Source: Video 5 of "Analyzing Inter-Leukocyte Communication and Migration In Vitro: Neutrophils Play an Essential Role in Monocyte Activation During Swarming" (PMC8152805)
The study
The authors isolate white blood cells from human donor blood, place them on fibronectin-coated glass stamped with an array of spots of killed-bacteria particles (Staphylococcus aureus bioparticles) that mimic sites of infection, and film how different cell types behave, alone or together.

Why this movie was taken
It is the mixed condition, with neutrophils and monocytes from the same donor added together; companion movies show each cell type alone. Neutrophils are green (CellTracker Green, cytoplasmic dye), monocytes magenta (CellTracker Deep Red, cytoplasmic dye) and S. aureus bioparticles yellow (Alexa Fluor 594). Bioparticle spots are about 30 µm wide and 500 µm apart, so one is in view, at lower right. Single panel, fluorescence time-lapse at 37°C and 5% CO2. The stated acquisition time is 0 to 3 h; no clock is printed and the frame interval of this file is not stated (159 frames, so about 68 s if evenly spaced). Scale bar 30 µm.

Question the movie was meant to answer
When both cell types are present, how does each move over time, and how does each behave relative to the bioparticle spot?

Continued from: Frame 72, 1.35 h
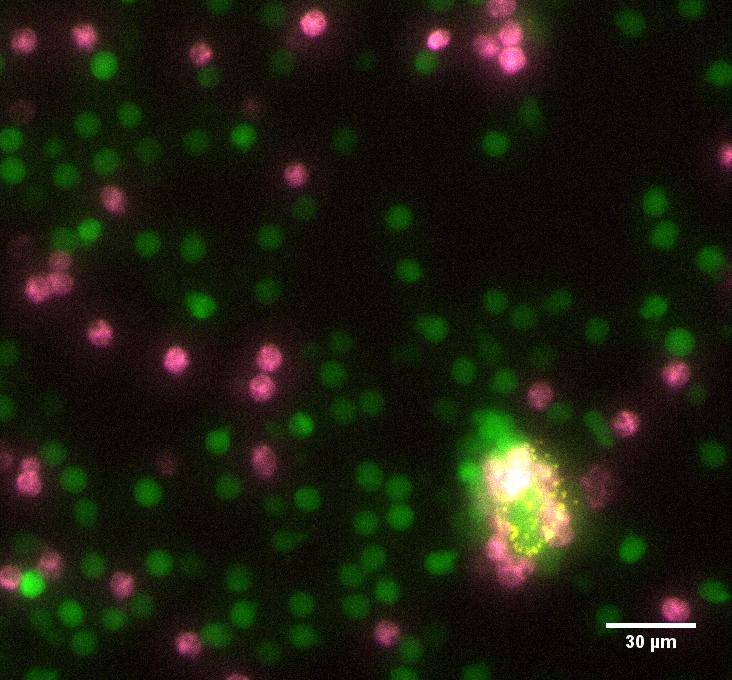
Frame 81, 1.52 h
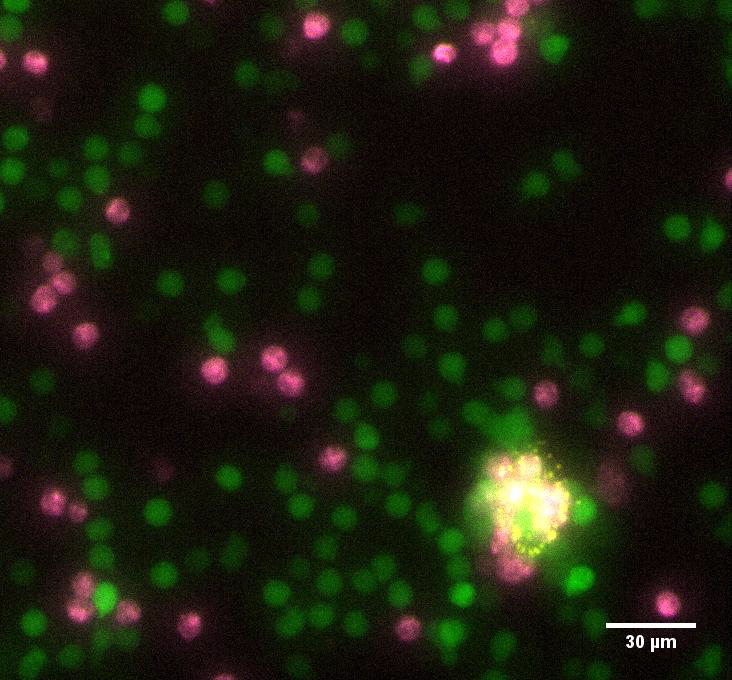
The monocyte cluster is now reorganising more than growing. No new monocyte clearly joins, but those on the patch pack more tightly and the lower-rim cells draw upward. The bright area spreads within about 2 min from the upper left across the centre and right as the stacked monocytes shift over neutrophils; it tracks the overlapping cells, and the puncta still visible have not moved, so particle transport is not shown.

Neutrophils are gathering around the cluster. They still approach from above and left at about 0.6 µm/min, and the zone within about 70 µm of the patch becomes more crowded. The signal at the upper-left edge dims, so that particular build-up was transient or its cells spread out, but the margin as a whole gains neutrophil dye, and one neutrophil crawls about 20 µm to the right side.

Monocyte attraction persists: the one I thought was diverted by a pair leaves them and travels about 25 µm toward the patch, and another enters from the right. Three near neighbours still barely move. The broad, dim monocyte shifts farther from the right edge, strengthening the case for reversible capture.

Far to the left, two monocytes and a bright neutrophil travel about 25 µm together, farther than most neighbours, suggesting adhesion between the cell types.

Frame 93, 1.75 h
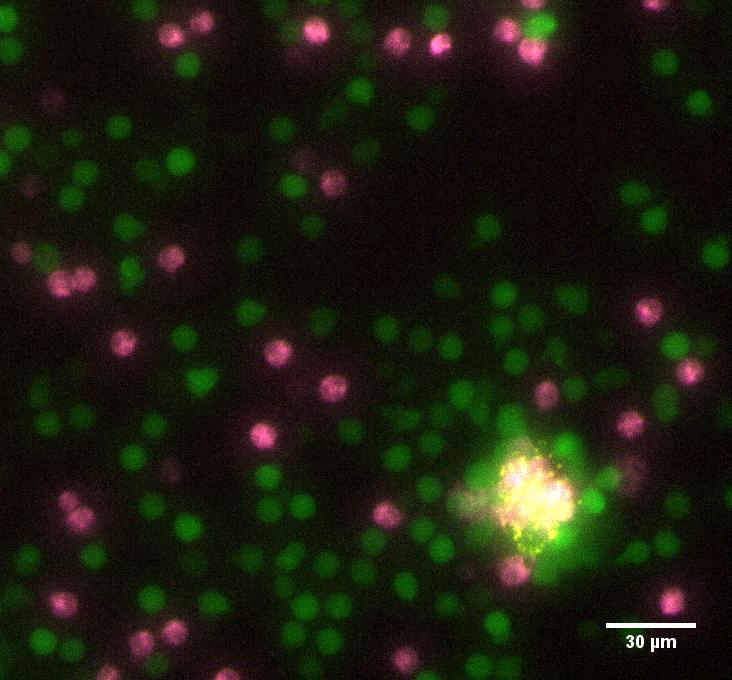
Neutrophils now drive the patch's growth, completing a collar around the monocyte-rich core. The bright neutrophil at the lower right reaches the edge and overlaps the particles within about 2–5 min. Neutrophil signal then broadens along the upper left, right and lower right, until it almost surrounds the patch, with dye at the margin up by about a quarter. Signals from the crowded core, perhaps leukotriene B4 or CXCL8, could be recruiting them in a gradual, swarm-like build-up. Spreading or stacking of cells already there would also widen the signal, but neutrophils above and left of the patch keep closing in at about 0.4 µm/min and a crowded halo of separate cells surrounds the collar. The few on the far side shift outward, so the inflow is uneven.

No new monocyte clearly joins. Three on the left move about 24–27 µm in 14 min, broadly toward the patch, and one on the right moves about 18 µm, ending about 8 µm closer. These opposing paths favour continued attraction over shared drift, although three near neighbours barely move.

The bright core still marks stacked monocytes and neutrophils, so uptake cannot be read from it. At lower left, the bright neutrophil moves off and its monocytes spread apart, so the adhesion I suggested was transient at best.

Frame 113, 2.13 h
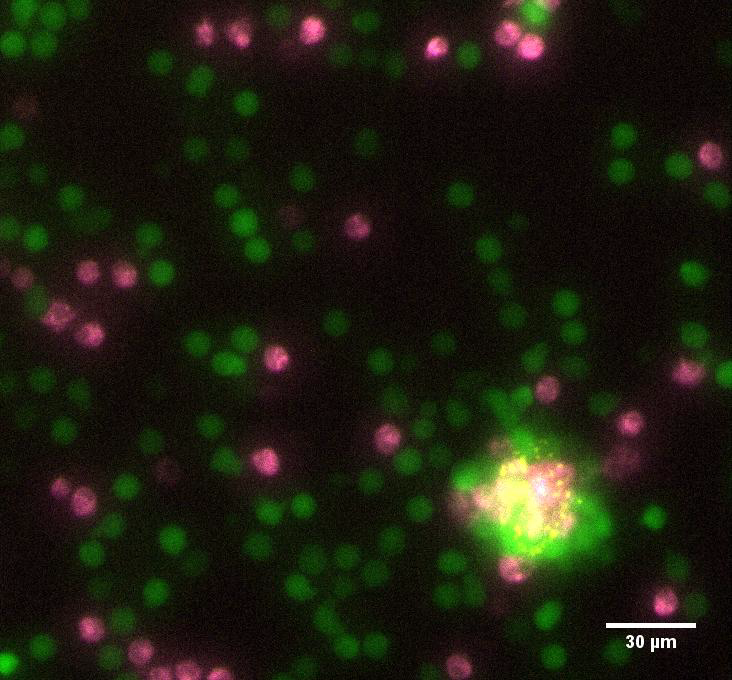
Monocyte homing resumes, but only among cells fairly near the patch. The one to the left crawls about 27 µm, pauses, then reaches the margin at about 1.99 h and stays, the first clear arrival since the burst from below. A second approaches steadily from the upper left, about 24 µm at 1 µm/min.

Farther out, the pull loses out. Two monocytes on the far left turn away and gather loosely with others, one right of the patch leaves the field, and one on the left advances, then retreats. The gradient is probably weak there, with random search or cues from other monocytes dominating. Close neighbours that hardly move show that proximity alone is not enough.

The neutrophil collar persists and brightens along the lower and lower-right rim. Neutrophils above and left still edge inward at about 0.3 µm/min, more slowly than before, and the halo of separate cells around the collar thins while the collar gains dye, as if some of them have joined. This is slow, continuing recruitment without the abrupt acceleration of a full swarm. From about 1.94 h, the bright core becomes uneven, with monocyte dye clearer on the right, so the stacked cells are shifting over one another; visible puncta stay put, and clearance is not shown.

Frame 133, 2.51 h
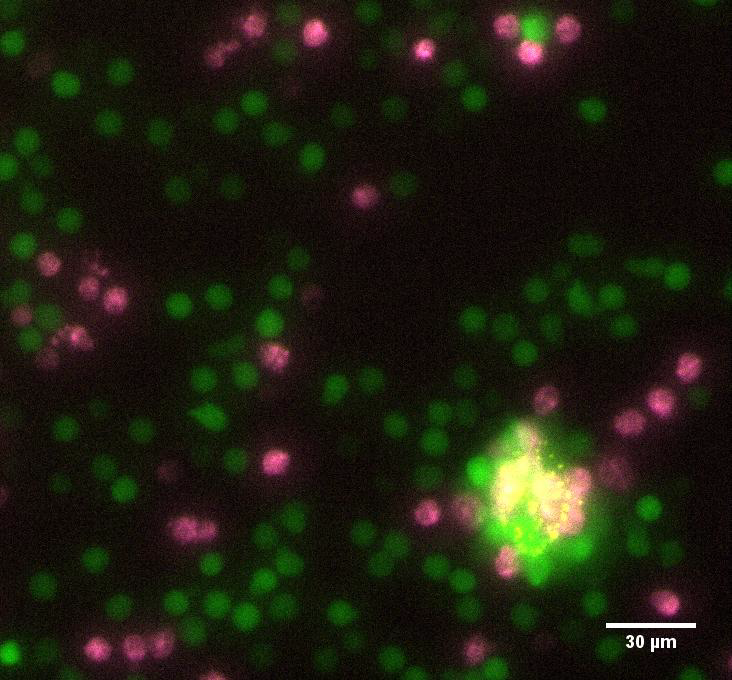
Monocytes still respond to the patch, but arrivals have slowed. The one approaching from the left covers about 28 µm in 23 min and stops beside the margin. On the right, a monocyte briefly overlaps a neighbour, then settles about 12 µm closer to the patch, so three cells form a line leading to it. Farther left, two monocytes travel together for roughly 40 µm, turn toward the patch and stall, so long-range attraction is not fully lost.

Within the cluster, cells are rearranging: monocytes become distinct along the right edge and upper tip, and the bright overlap of monocytes and neutrophils stretches upward with them. Visible puncta do not follow, so this is movement of cells over the particles. The neutrophil collar resolves partly into rounded cells at the lower right, but its signal around the patch as a whole is unchanged, so it is being reshaped without shrinking. Neutrophils above and left still move inward at about 0.4 µm/min, and some gather loosely above the patch, a few elongated, without joining yet.

Several monocytes far from the patch now show beaded dye, which could reflect vesicles in flattened cells, blebbing or early death.

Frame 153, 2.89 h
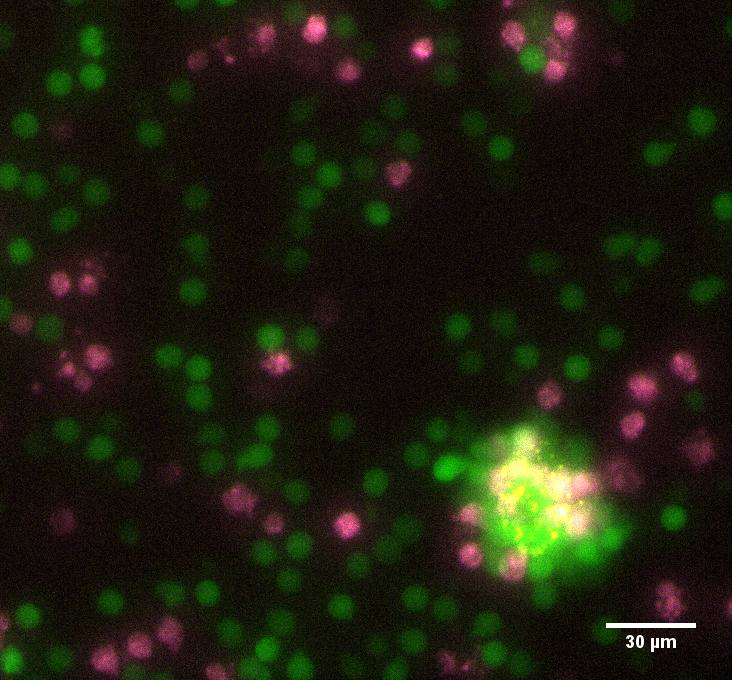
Monocytes still respond to the patch late in the recording, but in bursts and with little net entry. The monocyte waiting at the left margin slides about 20 µm around to the lower-left rim and stays in contact. Farther left, one lingers until 2.64 h, then crawls about 28 µm broadly toward the patch in 15 min. The paired monocytes behind it first retreat, then reverse and come back about 35 µm in 8 min, fitting intermittent sensing of a weak gradient better than steady chemotaxis. On the right, the three-cell line hardly advances.

The neutrophil collar gains a little more dye, about a tenth, as neutrophils continue to edge inward, and a bright neutrophil comes into view just outside its upper-left edge. On the patch, monocytes lie more around the edge and neutrophil signal fills the centre. As the overlap there opens, central puncta become visible again in their original places, including ones hidden beneath stacked cells. The particles were therefore masked, and neither redistribution nor clearance is evident.

Monocytes nearer the patch now look beaded too, one below it breaking into fragments, which favours blebbing or death over simple flattening; imaging stress could contribute.

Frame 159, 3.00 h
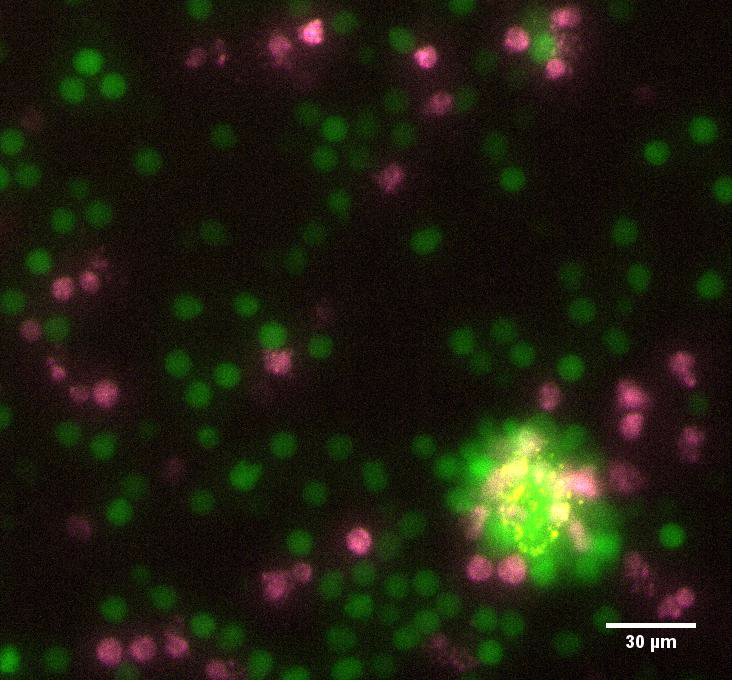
The patch ends the recording as a mixed cluster still exchanging cells. A monocyte from its right side appears to pass out through the neutrophil collar in about 3 min, roughly 25 µm, and becomes beaded just outside. This supports reversible capture, though possible blebbing or damage means it need not be healthy migration, and overlapping cells make its identity tentative.

Neutrophils meanwhile fill the upper-left collar. The bright one seen just outside it merges in within a minute or two and neighbours join it. Neutrophils farther out still edge toward the patch at about 0.4 µm/min, so its pull has not ended, but they arrive singly, without an abrupt swarm.

The leading monocyte of the left pair moves about 30 µm, mostly sideways to the patch, weakening the case for directed homing; the right-hand line barely advances. Both cell types have therefore been recruited, monocytes in faster, selective runs and neutrophils in a slower, broader inflow that built the collar. The central puncta remain in their original pattern, so there is no sign that the particles were cleared or moved in bulk, although uptake in place cannot be excluded.

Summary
Neutrophils and monocytes settled on fibronectin, at first drifting partly together, then crawled. Individual neutrophils touched the particles from the start, and their signal over the patch more than doubled between 0.30 and 0.49 h, while the first monocyte made contact at 0.30 h. Monocytes then converged from several sides between 0.49 and 1.2 h, typically at 3–5 µm/min, and packed over the particles. Neutrophils farther out closed in more slowly, about 0.3–0.6 µm/min on average, with far more runs toward the patch than away. This fits chemotaxis up local gradients, perhaps of attractants released by leukocytes engaging the particles, although no attractant was imaged and shared drift may add to the neutrophil bias.

Monocyte entry slackened after about 1.35 h, with occasional later arrivals. The neutrophil collar grew from about 0.9 h, nearly surrounded the patch by 1.75 h and was still slightly thickening at 3.00 h, a gradual swarm-like build-up without an abrupt surge. Some monocytes left, so retention was partly reversible. The bright core was overlapping monocytes and neutrophils, not gathered particles: the visible puncta kept their original pattern to the end, so neither clearance nor bulk redistribution was shown.

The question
Both cell types moved toward the spot when together, in different ways. Monocytes homed in fast, selective runs: none was on the patch at 0.00 h, one touched it at 0.30 h, several spanned it at 0.80 h, and they formed much of the core by 1.35 h, while many others stayed put, paired or wandered. Neutrophils wandered individually but with a net inward bias, clear on all sides by 0.6–1.1 h; they filled the patch early and then ringed it. In the companion movies, monocytes alone leave only a small group on one side of the spot, whereas neutrophils alone form a dense cluster by about 0.8–1 h, sooner than here. That supports neutrophils helping monocytes to home, and perhaps a slower swarm in the mixture, but one spot per condition cannot establish either. Overlapping dyes prevent reliable counts and proof of uptake.

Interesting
1. Monocytes gathered around neutrophil signal far above the patch by 0.80 h, and a looser group remained at 3.00 h. Neutrophils, or unseen particles, may form a second attractive site. Confidence in the clustering is high, in the cause low. Blocking neutrophil-derived attractants and checking for stray particles would test this.

2. The patch centre changed from monocyte-covered at 1.75 h to neutrophil signal with visible puncta at 3.00 h, when monocytes lay more toward its edge. The cell types may sort or exchange places over particles that stay fixed. Confidence in the arrangement is moderate, because monocyte dye also fades with time and stacked cells saturate the image. Confocal imaging with pH-sensitive particles and single-dye controls would separate sorting from uptake.

3. Many monocytes looked beaded or fragmented from about 2.5 h, including some far from the patch, while most neutrophils stayed smooth. Monocytes filmed alone show it too, so it does not require neutrophils. Blebbing, vesicle formation or death, perhaps from dye or light stress, could explain it. Confidence in the appearance is high, in death low. Annexin V, a viability dye and reduced illumination would distinguish these.

